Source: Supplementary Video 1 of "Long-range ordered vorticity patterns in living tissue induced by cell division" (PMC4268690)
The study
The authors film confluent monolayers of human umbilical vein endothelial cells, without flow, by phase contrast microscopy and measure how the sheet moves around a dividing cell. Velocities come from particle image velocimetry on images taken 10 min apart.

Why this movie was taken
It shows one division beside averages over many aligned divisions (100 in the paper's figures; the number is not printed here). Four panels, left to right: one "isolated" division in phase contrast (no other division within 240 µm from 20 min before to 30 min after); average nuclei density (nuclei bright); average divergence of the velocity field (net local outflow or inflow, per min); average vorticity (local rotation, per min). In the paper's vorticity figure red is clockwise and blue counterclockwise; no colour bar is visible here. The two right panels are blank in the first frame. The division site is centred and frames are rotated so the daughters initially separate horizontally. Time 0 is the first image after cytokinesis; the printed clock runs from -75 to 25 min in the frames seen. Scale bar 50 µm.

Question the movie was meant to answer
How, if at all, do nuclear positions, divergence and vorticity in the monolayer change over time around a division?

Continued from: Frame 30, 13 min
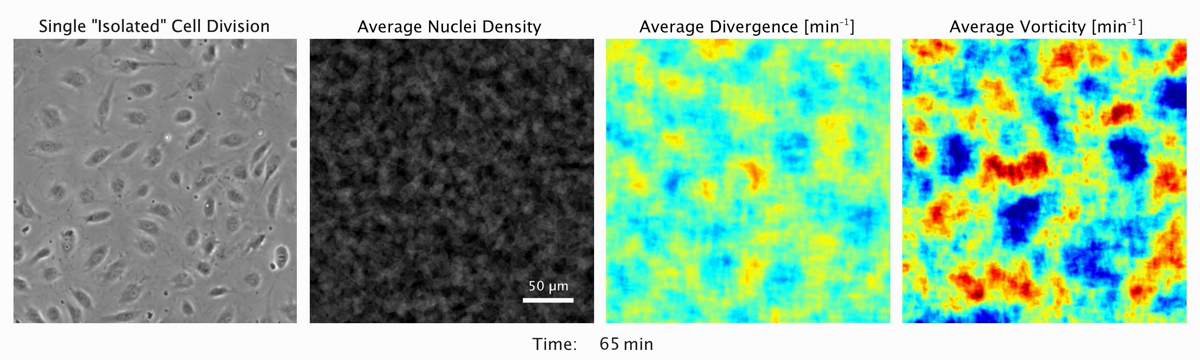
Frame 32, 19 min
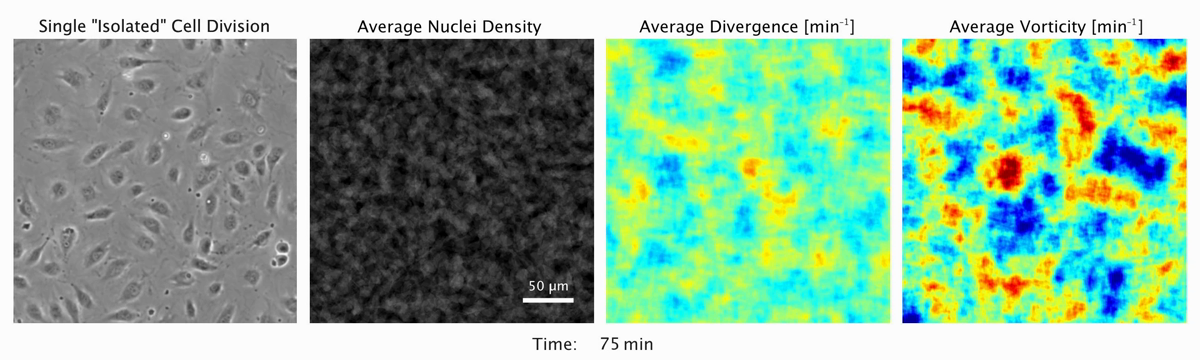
The daughters' spreading and the rotation around them are both fading. By the printed 75 min, outflow at the division site is a small spot, about two-fifths of its strongest level but still the strongest nearby, so active margin expansion is slow. The four-part rotation is no longer distinguishable from background close to the site. One side still has a clockwise patch and a weakening counterclockwise one. On the other, a new clockwise band lies below a persistent counterclockwise patch, giving the four signs expected for outward motion along the axis. However, that pair is farther from the site, one clockwise patch straddles the axis, and the background has equally strong swirls, so chance alignment is the simpler reading.

The nuclei show no daughter peaks, but the example's two daughters are still recognisable, now about 39 µm apart, so they have continued to move away from each other.

The distant mitotic cell has completed its split into two rounded daughters, separated along its former long axis. This supports reading its dark bars as separating chromosomes in anaphase.

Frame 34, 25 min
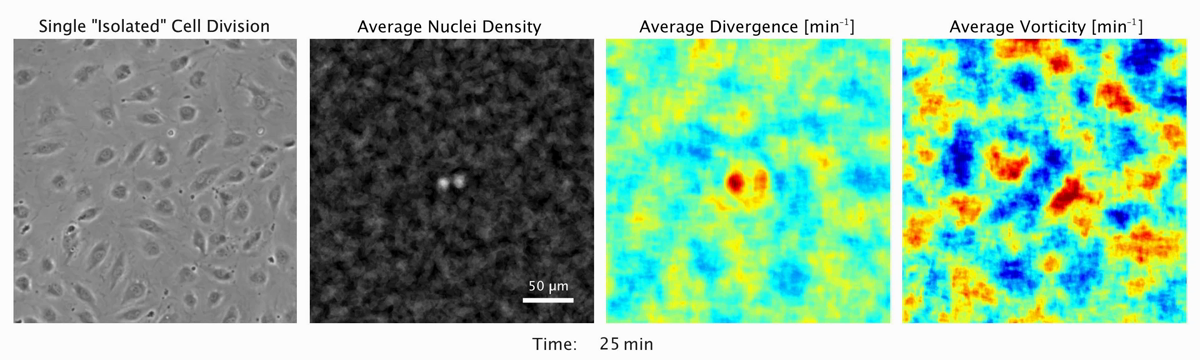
By the printed 80 min, the distant pair of daughters had begun respreading: their bright halos had faded within one imaging step, as expected when rounded cells regain adhesion and flatten. The first division's example daughters had moved on to about 50 µm apart. The flow maps had not been updated, so they add nothing new about that division.

The clock then returns to 25 min, so the reappearing nuclear peaks are the first division's daughters seen again, about 16 µm apart, not a second split or a sheet recovering its pattern.

Set against 75 min, this earlier state shows what was lost. At 25 min the daughters push outward strongly, with unequal outflow peaks inside a ring. Four vorticity patches sit close around them, with signs fitting outward motion along the axis and return flow beside it, in an arrangement few other places in the map match. By 75 min outflow had fallen to about two-fifths and the close four-part rotation to background level. Rotation therefore seems to fade along with the spreading that probably drives it; the patches left farther out are no stronger than ordinary swirls.

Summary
HUVECs form a thin, junction-coupled sheet that flows constantly, so a dividing cell acts within background swirls. From -75 to -45 min by the printed clock, mothers sat flat, with one nuclear peak in a nucleus-poor gap that was already longer along the future division axis (about 34 to 36 µm from the centre) than across it (about 24 µm), and no clear central flow pattern. Around -35 min an off-centre divergence patch appeared, becoming a nearly complete ring about 40 µm across by -25 min. I read it as inflow, as mothers retracted their margins, probably through loss of adhesions and cortical tension; it stayed nearly as strong until just before division. The example mother had drawn in to a lens along the axis by -30 min, reached probable metaphase by -20 min and was round by -10 min. By 5 min she had split, and the averaged nuclear peaks were about 11 µm apart. Central divergence then reversed sign: respreading daughters pushed outward from 15 min, with peaks on both sides at 25 min. Net outflow stayed high to 45 min while losing its two-sided form, then declined to about two-fifths by 75 min. Average nuclear peaks moved to about 22 µm apart by 45 min, fading step by step into a faint excess by 55 min, while the example's daughters reached about 50 µm apart by 80 min.

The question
All three change, with differing certainty. Nuclear positions change clearly: one peak becomes two aligned peaks that separate slowly and blur as daughters wander. Divergence also changes clearly in timing and place: a central feature from -35 to 5 min, sign reversed by 25 min. Inflow then outflow is the sensible reading, but no colour bar is visible and changing phase texture may contribute. Vorticity probably changes too: four alternating patches with the signs expected for outward motion along the axis are absent before -35 min, faint before division, clearest at 5 and 25 min, and back in the background by 75 min. Single distant patches are as strong, but almost no other place carries such a set at 5 or 25 min. The pattern stands out only within about 50 µm here; any longer reach is not shown.

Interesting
1. The nucleus-poor gap was elongated along the division axis more than an hour before division. Mothers' interphase shape may already set the spindle axis, as in other cultured cells (PMC7521479). Fairly sure of the shape, less of the cause. Test: label membranes to measure mother shape, then grow cells on patterns that change it before mitosis.

2. Outflow lost its two-sided form by 35 to 45 min although its net strength held. Early respreading may follow the spindle axis and later spreading each daughter's own protrusions. Moderate confidence. Test: track daughter margins with a membrane reporter, and average divisions by daughter positions instead of the division axis.

3. Outflow peaks at 25 min were unequal. Daughters may respread unequally, but if their left-right labels are arbitrary, this is probably sampling noise. Low confidence. Test: randomly flip the left-right order of each division before averaging, and measure daughter area and focal adhesions with a membrane and paxillin reporter.

